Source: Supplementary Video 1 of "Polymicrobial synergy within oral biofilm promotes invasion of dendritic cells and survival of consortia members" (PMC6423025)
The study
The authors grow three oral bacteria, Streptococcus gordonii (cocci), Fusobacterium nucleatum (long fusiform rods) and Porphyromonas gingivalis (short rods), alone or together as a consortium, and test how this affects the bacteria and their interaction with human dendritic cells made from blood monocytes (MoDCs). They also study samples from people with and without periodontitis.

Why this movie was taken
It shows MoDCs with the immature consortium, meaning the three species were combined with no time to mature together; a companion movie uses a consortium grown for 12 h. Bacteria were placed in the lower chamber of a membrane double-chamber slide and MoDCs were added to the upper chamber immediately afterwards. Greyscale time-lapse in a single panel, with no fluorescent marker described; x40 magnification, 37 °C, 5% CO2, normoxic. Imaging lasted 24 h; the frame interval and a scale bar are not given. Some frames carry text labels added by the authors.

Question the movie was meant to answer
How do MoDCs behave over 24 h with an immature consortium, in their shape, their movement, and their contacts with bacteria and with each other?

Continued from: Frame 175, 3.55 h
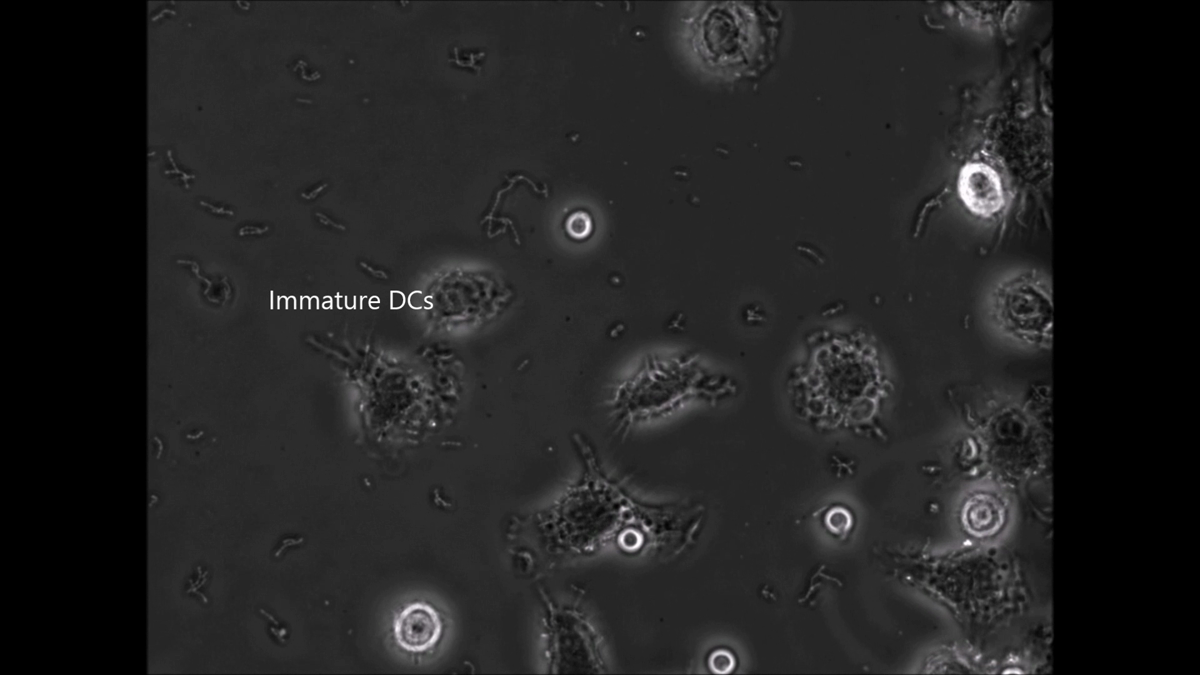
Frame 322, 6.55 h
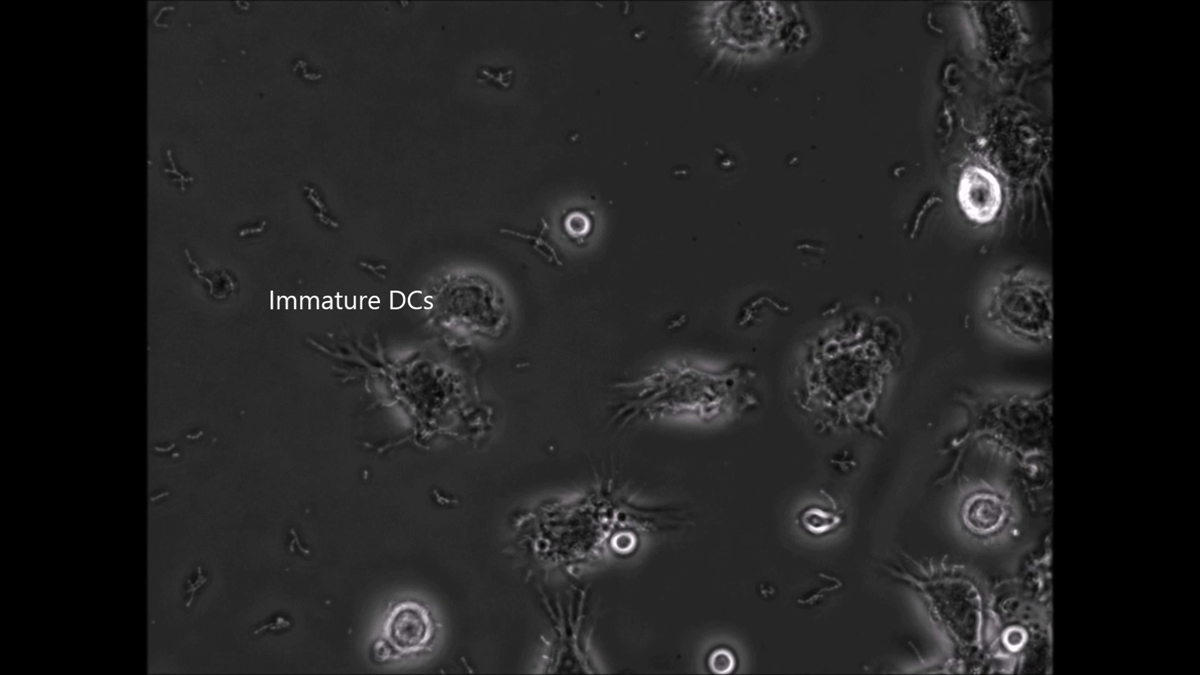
The MoDCs now pull in broad sheets and leave arrays of fine processes, while staying mostly in place. The cell bearing the small sphere loses its stalk by 4.55 h and narrows into a filament-fringed body. The central elongated MoDC trails parallel filaments opposite its blunt end, and the MoDC at the lower edge splays strands from a narrowed stalk. The triangular MoDC lengthens the comb at its upper corner and adds a branching process at its lower one by about 5.5 h. These are probably retraction fibres left at adhesions, though early dendrites or attached rods are possible; the shape alone doesn't show maturation.

The vesicle-rich MoDC grows a granular lobe by 4.78 h as its smaller compartments rearrange, while its largest one persists.

Bacterial joining recurs. A drifting chain meets the star-shaped clump beside that MoDC at about 5.4 h, forming a hooked chain that stays joined for over an hour. The arch sways over by 3.9-4.0 h until its free arm touches a small sphere. Another small sphere elongates and reorients after 5 h, suggesting a live cell, perhaps a lymphocyte. No MoDC cluster has formed.

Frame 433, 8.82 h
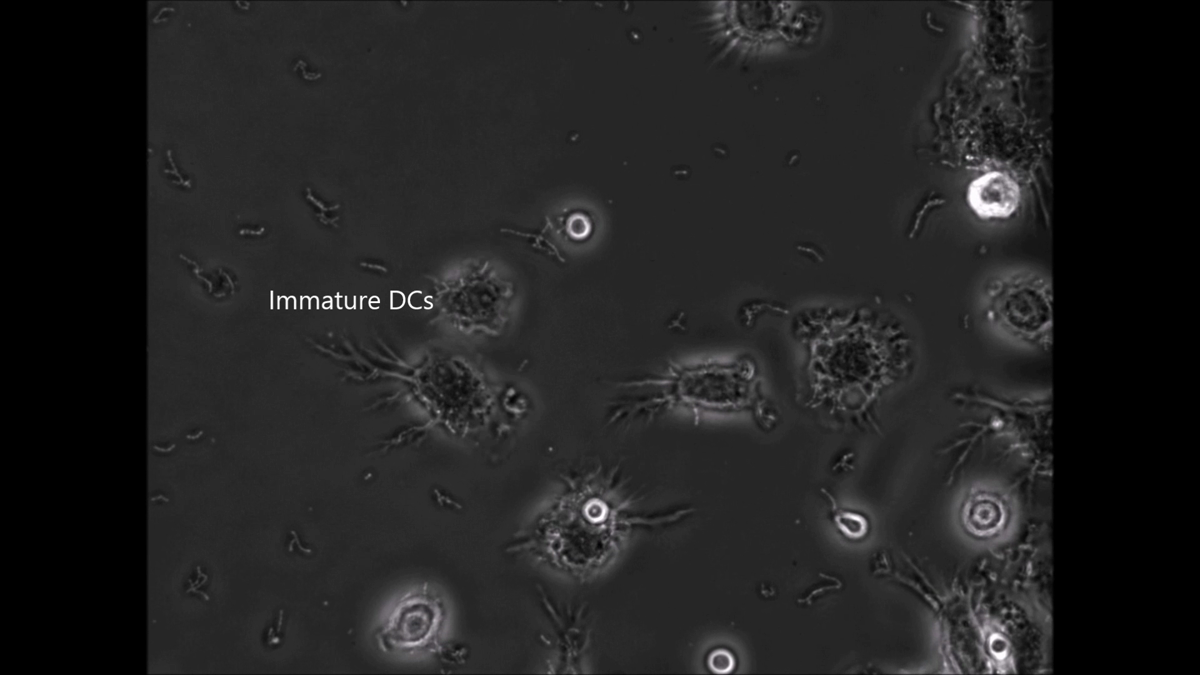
The MoDCs now contract their bodies and keep branched processes, giving a more dendritic outline. The elongated MoDC compacts into a blunt block while its trailing filaments sharpen and fork; its neighbour toward the label does likewise, and so does a cell in the side gathering. Persisting for hours favours partly stabilised processes over purely transient retraction fibres, though shape alone still cannot show maturation.

Elsewhere membrane advances. The vesicle-rich MoDC broadens a lobed front from about 8 h until it touches the stationary hooked chain, keeping short fibres opposite. In the upper side gathering, a granular sheet spreads over chain-like material from 8.06 h; capture is likelier here, but uptake is unresolved.

The small sphere shifts from its MoDC's edge to over its body by 8.06 h, probably riding on its surface. The teardrop cell elongates, rounds up, then elongates again, supporting a live cell. Anchored chains barely lengthen, so bacterial growth looks slow. No compact cluster has formed.

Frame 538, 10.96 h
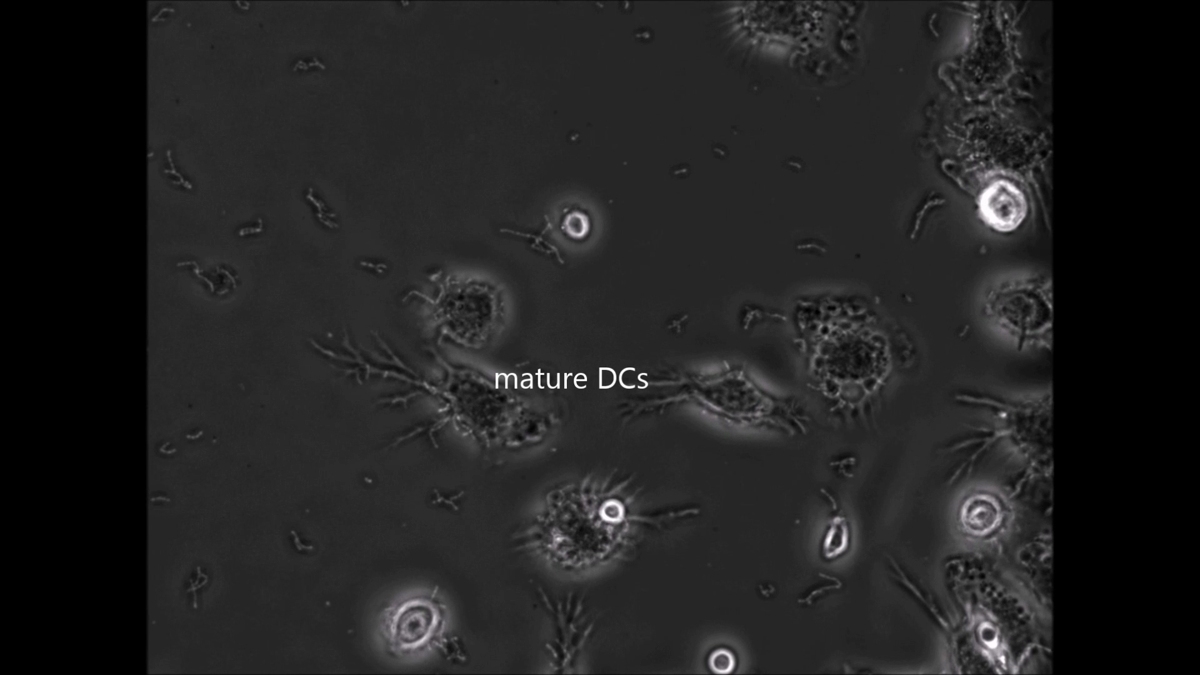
The MoDCs are turning branched, one-sided outlines into elongated, two-ended shapes, and the authors now label cells as mature DCs. That fits dendrite extension, but no CD83, CD86 or MHC II signal is shown, so maturation remains their reading.

The elongated MoDC pushes a granular lobe from its blunt end by 9.18 h. The lobe repeatedly knobs and forks, then ends as a tuft of fine processes by 10.96 h, leaving a spindle-shaped body. Its opposite processes hold their place, so protrusion probably works against stable adhesions. The neighbour with the fixed comb likewise extends a vesicle-rich lobe away from its comb.

The vesicle-rich MoDC gathers small clear compartments beneath its upper front by about 10.9 h, probably macropinocytic, while its one large compartment stays at the opposite side, as it has for hours. The hooked chain beside it flexes but stays outside, so touching didn't lead to visible uptake. The teardrop cell keeps changing shape while its thin tail stays put, suggesting tethering. Most chains barely lengthen, and no compact cluster forms.

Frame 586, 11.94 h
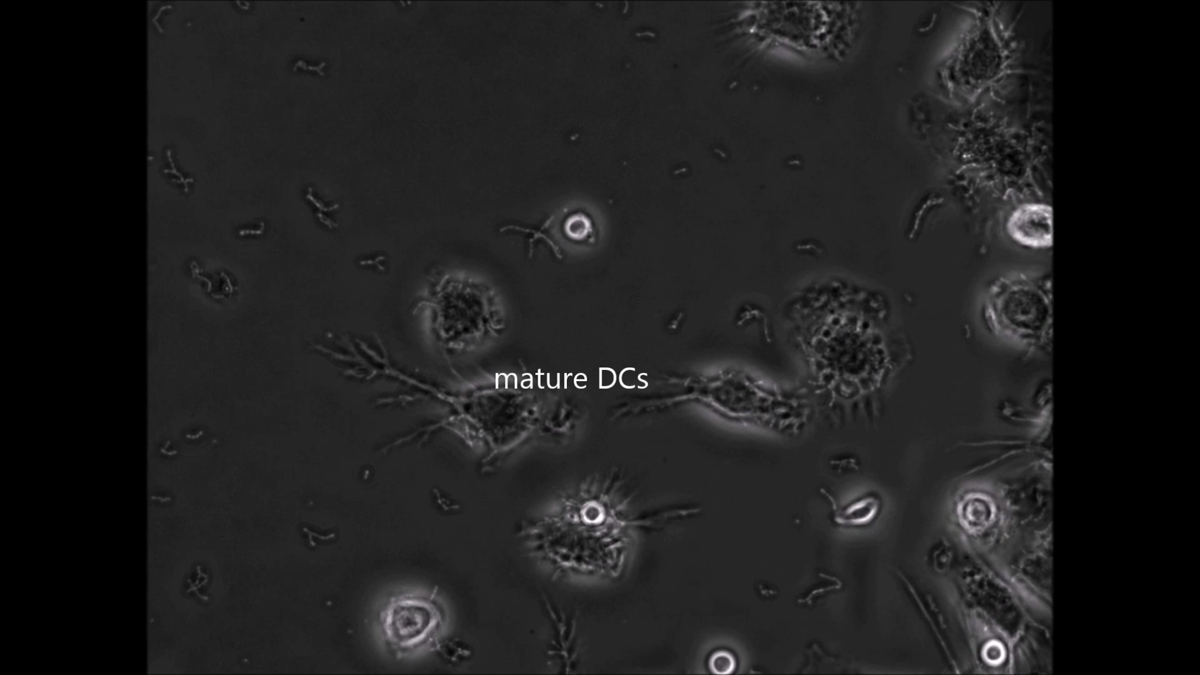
The MoDCs are now pulling against long-lived attachments, and two side-gathering cells pull away. The cell with forked processes holds until about 11.45 h, then withdraws its body beyond the field within roughly 20 minutes, leaving thin, straight fibres. This release resembles actomyosin contraction against adhesions, so at least some of its "dendrites" were probably retraction fibres. The refractile MoDC also slides outward by about half its width and parts from its spiky neighbour, ending a contact of some eight hours.

The elongated MoDC turns its fine tuft back into a blunt, folded lobe by 11.12 h, while its opposite processes stay put. The lobe reaches or nearly reaches the vesicle-rich MoDC around 11.61 h, without lasting fusion of outlines. That neighbour spreads a broad, ruffled fan while a ring of clear compartments remains around its dense body; only the largest one breaks up, between about 11.4 and 11.9 h. The hooked chain remains outside the fan.

The teardrop cell swings back and forth around its fixed tail, strengthening the case for tethering. No compact cluster forms.

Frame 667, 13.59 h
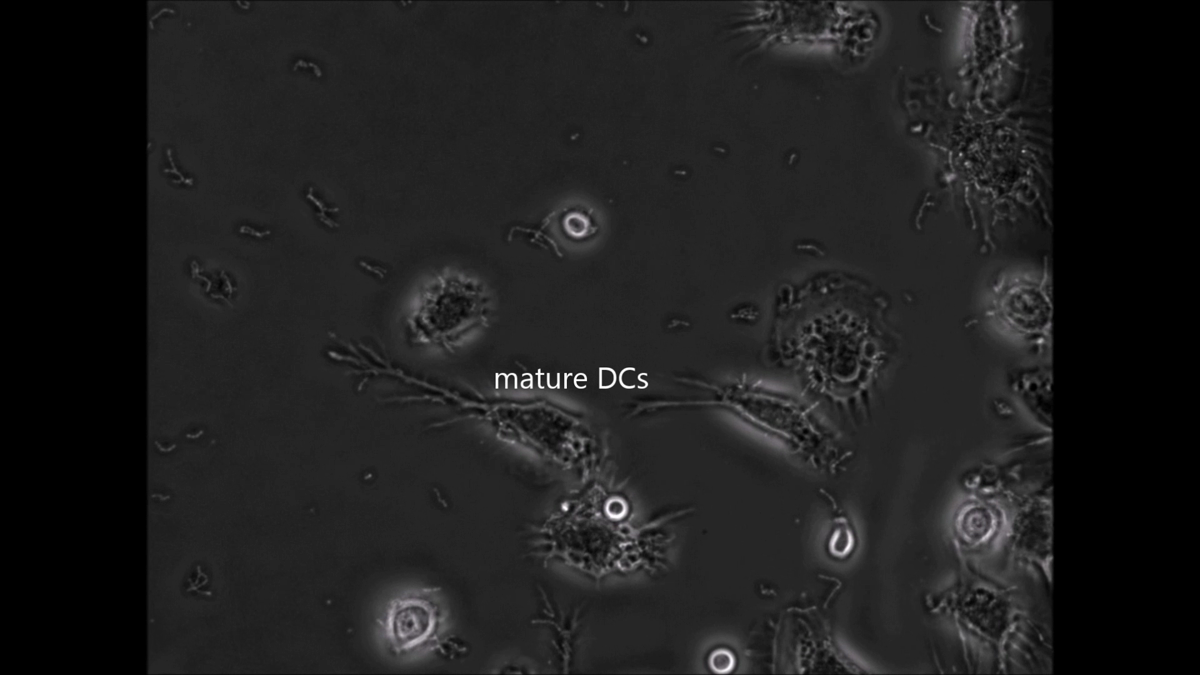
The MoDCs now use their mobile ends to reach neighbours and bacteria while their opposite processes stay anchored. The comb-bearing MoDC bends its vesicle-rich lobe toward the cell carrying the small sphere, meets it by about 12.78 h and keeps that contact for some 50 minutes. Its body follows and its branched processes straighten into a bundle, as if under tension, probably from actomyosin pulling.

The elongated MoDC swings its lobe away from the vesicle-rich cell and reaches a stationary bacterial clump by about 13.31 h. Minutes later the clump is no longer separate and rods lie at the lobe's tip, suggesting capture, though uptake is unresolved. A new, vesicle-filled MoDC pushes its front in from below from about 12.6 h and touches a stationary bacterial chain by 13.4 h. In the side gathering, the refractile MoDC leaves the field by about 12.2 h.

The vesicle-rich MoDC thins its fan into a broad lamella. Meanwhile the hooked chain's free arm touches that margin, then disappears by 12.78 h, leaving a compact clump: folding, breakage or uptake could explain it. The teardrop cell rounds and re-elongates, still tethered.

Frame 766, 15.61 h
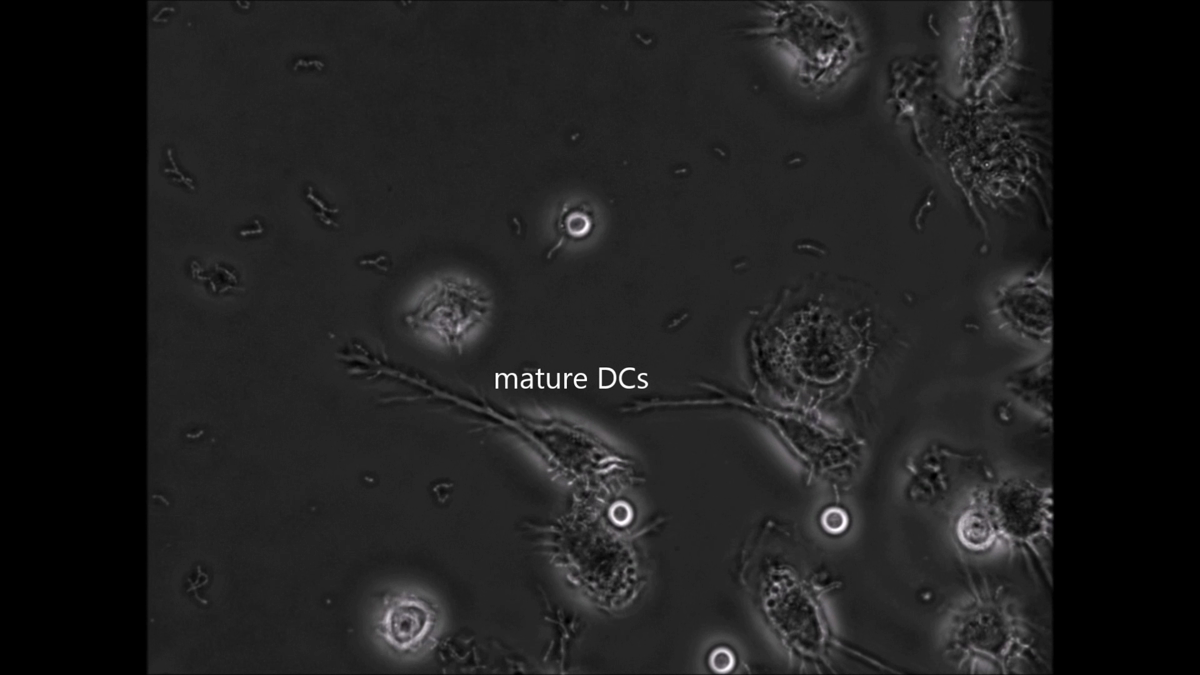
The MoDCs keep foraging at their mobile ends, and their cell-to-cell contacts are lasting longer. The comb-bearing MoDC stays joined to the sphere-carrying cell, now for nearly three hours, while its branched processes draw into a tighter stalk, consistent with sustained tension. The elongated MoDC similarly stays against the vesicle-rich cell, whose body widens toward it. These are durable pairs, not a compact cluster.

The vesicle-rich MoDC's margin reaches the neighbouring compact clump by 13.92 h; the clump is no longer separate by 14.27 h, and small vesicles then crowd that flank. This favours capture and possibly phagocytosis, though internalisation isn't resolved. The vesicle-filled MoDC from below brings in its dense body, straight fibres trailing. It bends the bacterial chain it had touched into a kink and crawls past, so the chain rides on its flank rather than being engulfed. Near the lower round MoDC, another cell pushes a granular lobe into the field by about 15.5 h.

The teardrop cell swings until about 14.9 h, then stays spherical and refractile, perhaps quiescent or dying; its tether meets the elongated MoDC's lobe by 15.6 h. The MoDC above the label also partly rounds up.

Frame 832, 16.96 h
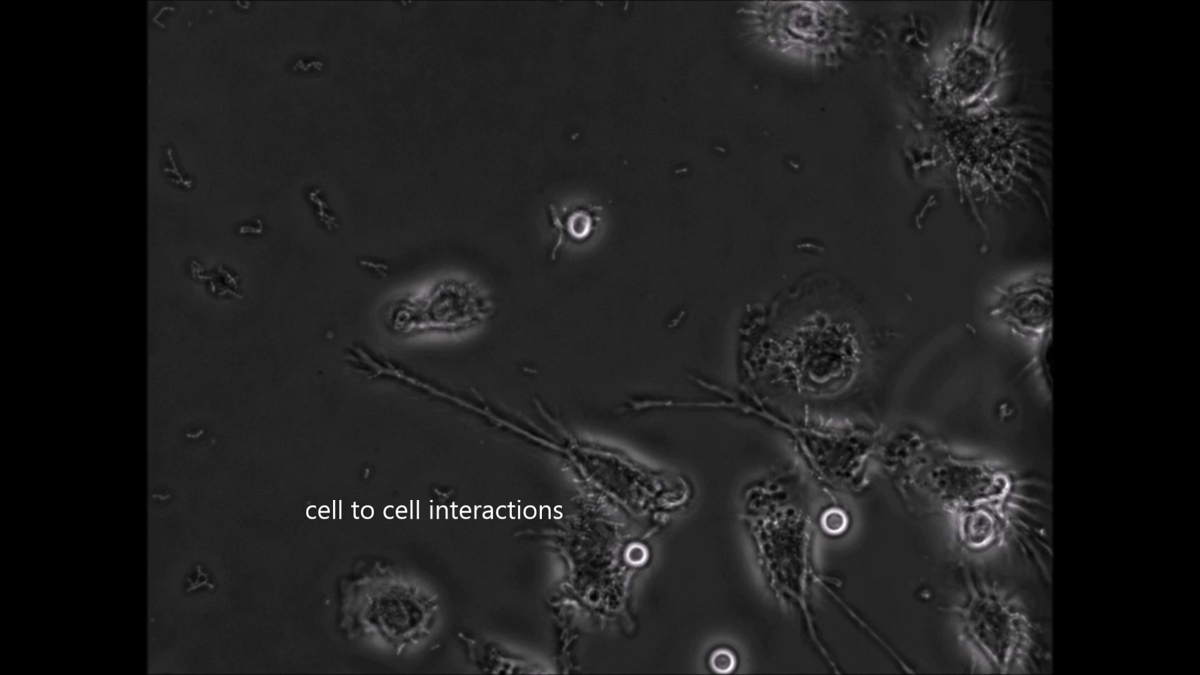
The MoDCs are turning isolated pairs into a loose chain of contacts, which the authors now label cell-to-cell interactions. In the side gathering, the cell beside the refractile sphere repeatedly reshapes a granular lobe from 15.84 h, advances it after 16.51 h and meets the elongated MoDC by 16.96 h. That MoDC's contact with the vesicle-rich cell narrows meanwhile, so partners can change. The vesicle-filled MoDC that entered from below replaces a thin lamella with a compact lobe by 16.29 h and its body follows, drawing two rear fibres long and straight; the kinked bacterial chain still hangs outside its flank. Front protrusion against slowly releasing rear adhesions probably drives this advance.

The comb-bearing MoDC keeps its partner but slides past it, lengthening its anchored stalk and ending in a curled ruffle. The small sphere travels with the partner, supporting surface attachment.

Rounding proves reversible: the lower round MoDC flattens abruptly after 16.73 h, and the one above the comb elongates behind a lobe. No compact cluster forms, and these contacts alone cannot show signalling or bacterial transfer.

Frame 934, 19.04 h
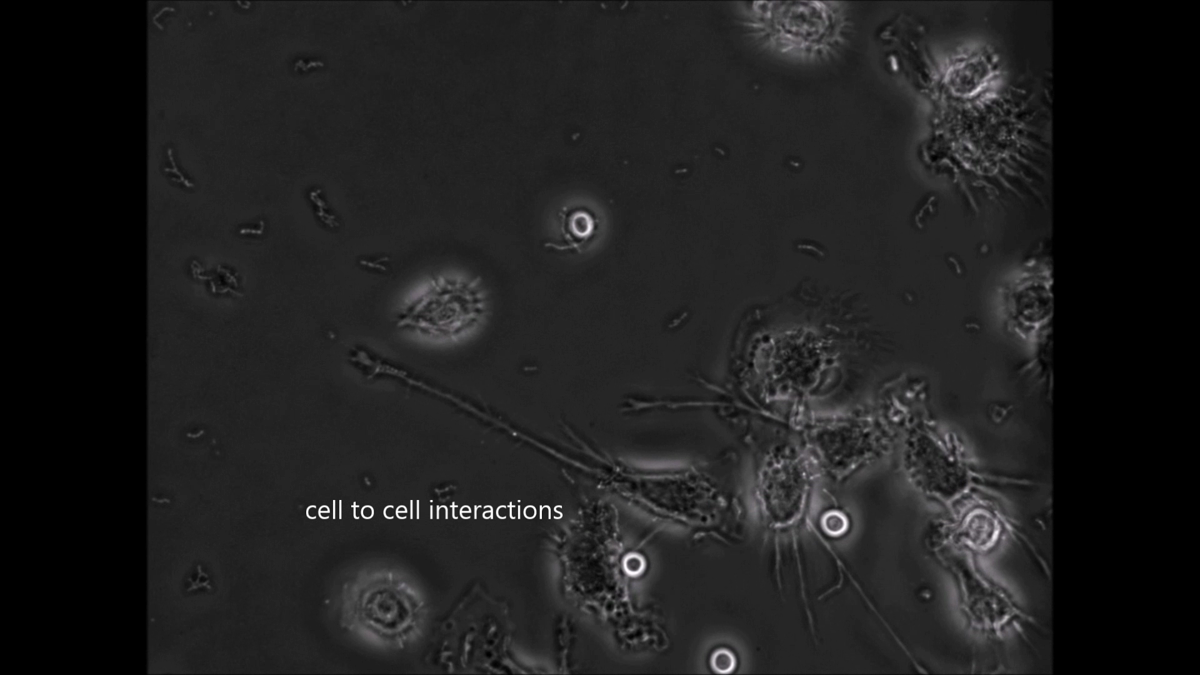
The MoDCs are tightening their chain of contacts into a loose cluster, the first in this movie. The vesicle-filled MoDC that entered from below moves up and shortens until it lies against the elongated MoDC by 18.69-19.04 h, leaving several taut rear fibres. This fits actomyosin contraction against slowly releasing adhesions. The vesicle-rich MoDC's dense body shifts off-centre and a narrow bridge joins it to the elongated cell.

Not every contact holds. The side-gathering MoDC's lobe separates from the elongated cell at 17.31 and about 18.35 h, then meets it again, so these cells probe repeatedly. Its refractile neighbour rounds up by 17.65-18.00 h, then flattens and sends a granular lobe toward the MoDC below.

The comb-bearing MoDC advances and replaces its curled ruffle with a broader front that nears the cluster, while its anchored stalk lengthens and thins. The MoDC above it rounds into a spiny cell. Chemokines or adhesion molecules could drive this gathering, but chance encounters remain possible. Isolated bacterial chains stay largely unchanged.

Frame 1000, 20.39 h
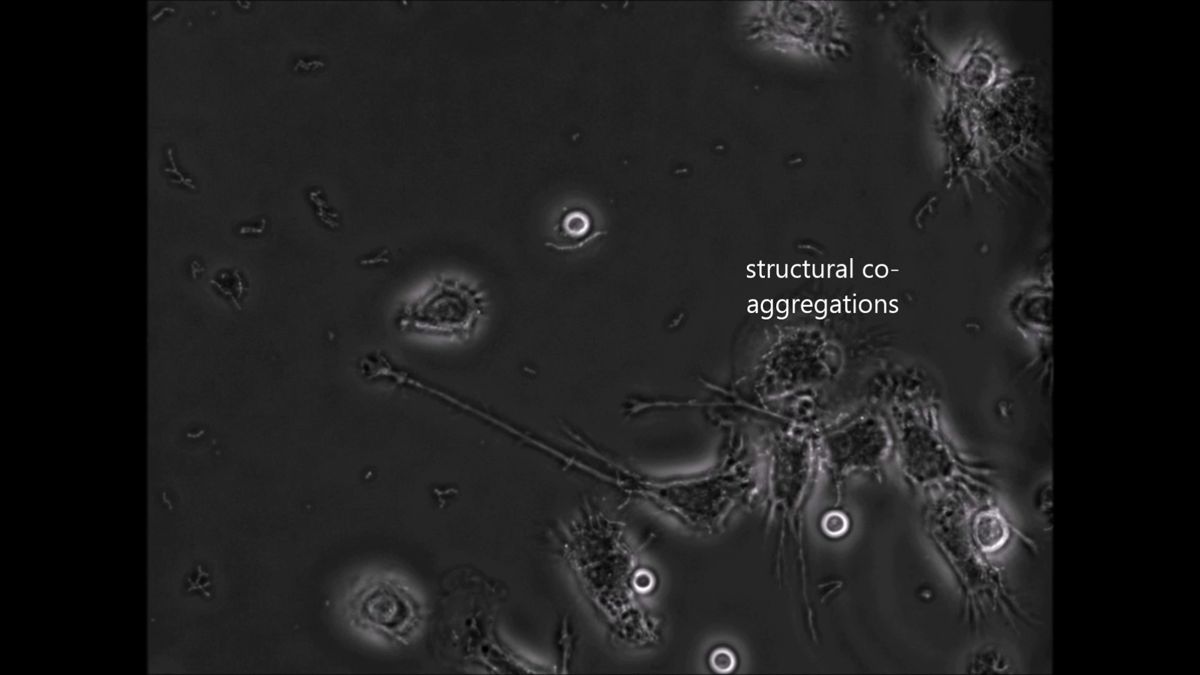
The loose cluster is now a nearly continuous MoDC network, probably built as cells push actin-rich fronts toward neighbours and release rear adhesions. The comb-bearing MoDC turns its front upward and meets the vesicle-filled cell by about 19.7 h, while the anchored end of its long stalk edges inward only slightly. Its sphere-carrying partner stays behind and a gap opens by about 20.2 h, so even a contact lasting some seven hours was reversible.

The vesicle-filled MoDC loses its longest rear fibre between 19.5 and 19.9 h and narrows toward the shared junction, fitting retraction or rupture under tension. As that fibre goes, it leaves on the substrate the kinked bacterial chain that this cell had dragged since it arrived, so hours of contact did not end in uptake. At the other end of the network, the lowest side-gathering MoDC spreads up against its neighbour, with the refractile cell overlapping it.

The authors label this "structural co-aggregations". The frames support MoDC aggregation, but cannot show whether captured bacteria help bind the cells. Most isolated chains remain uncollected.

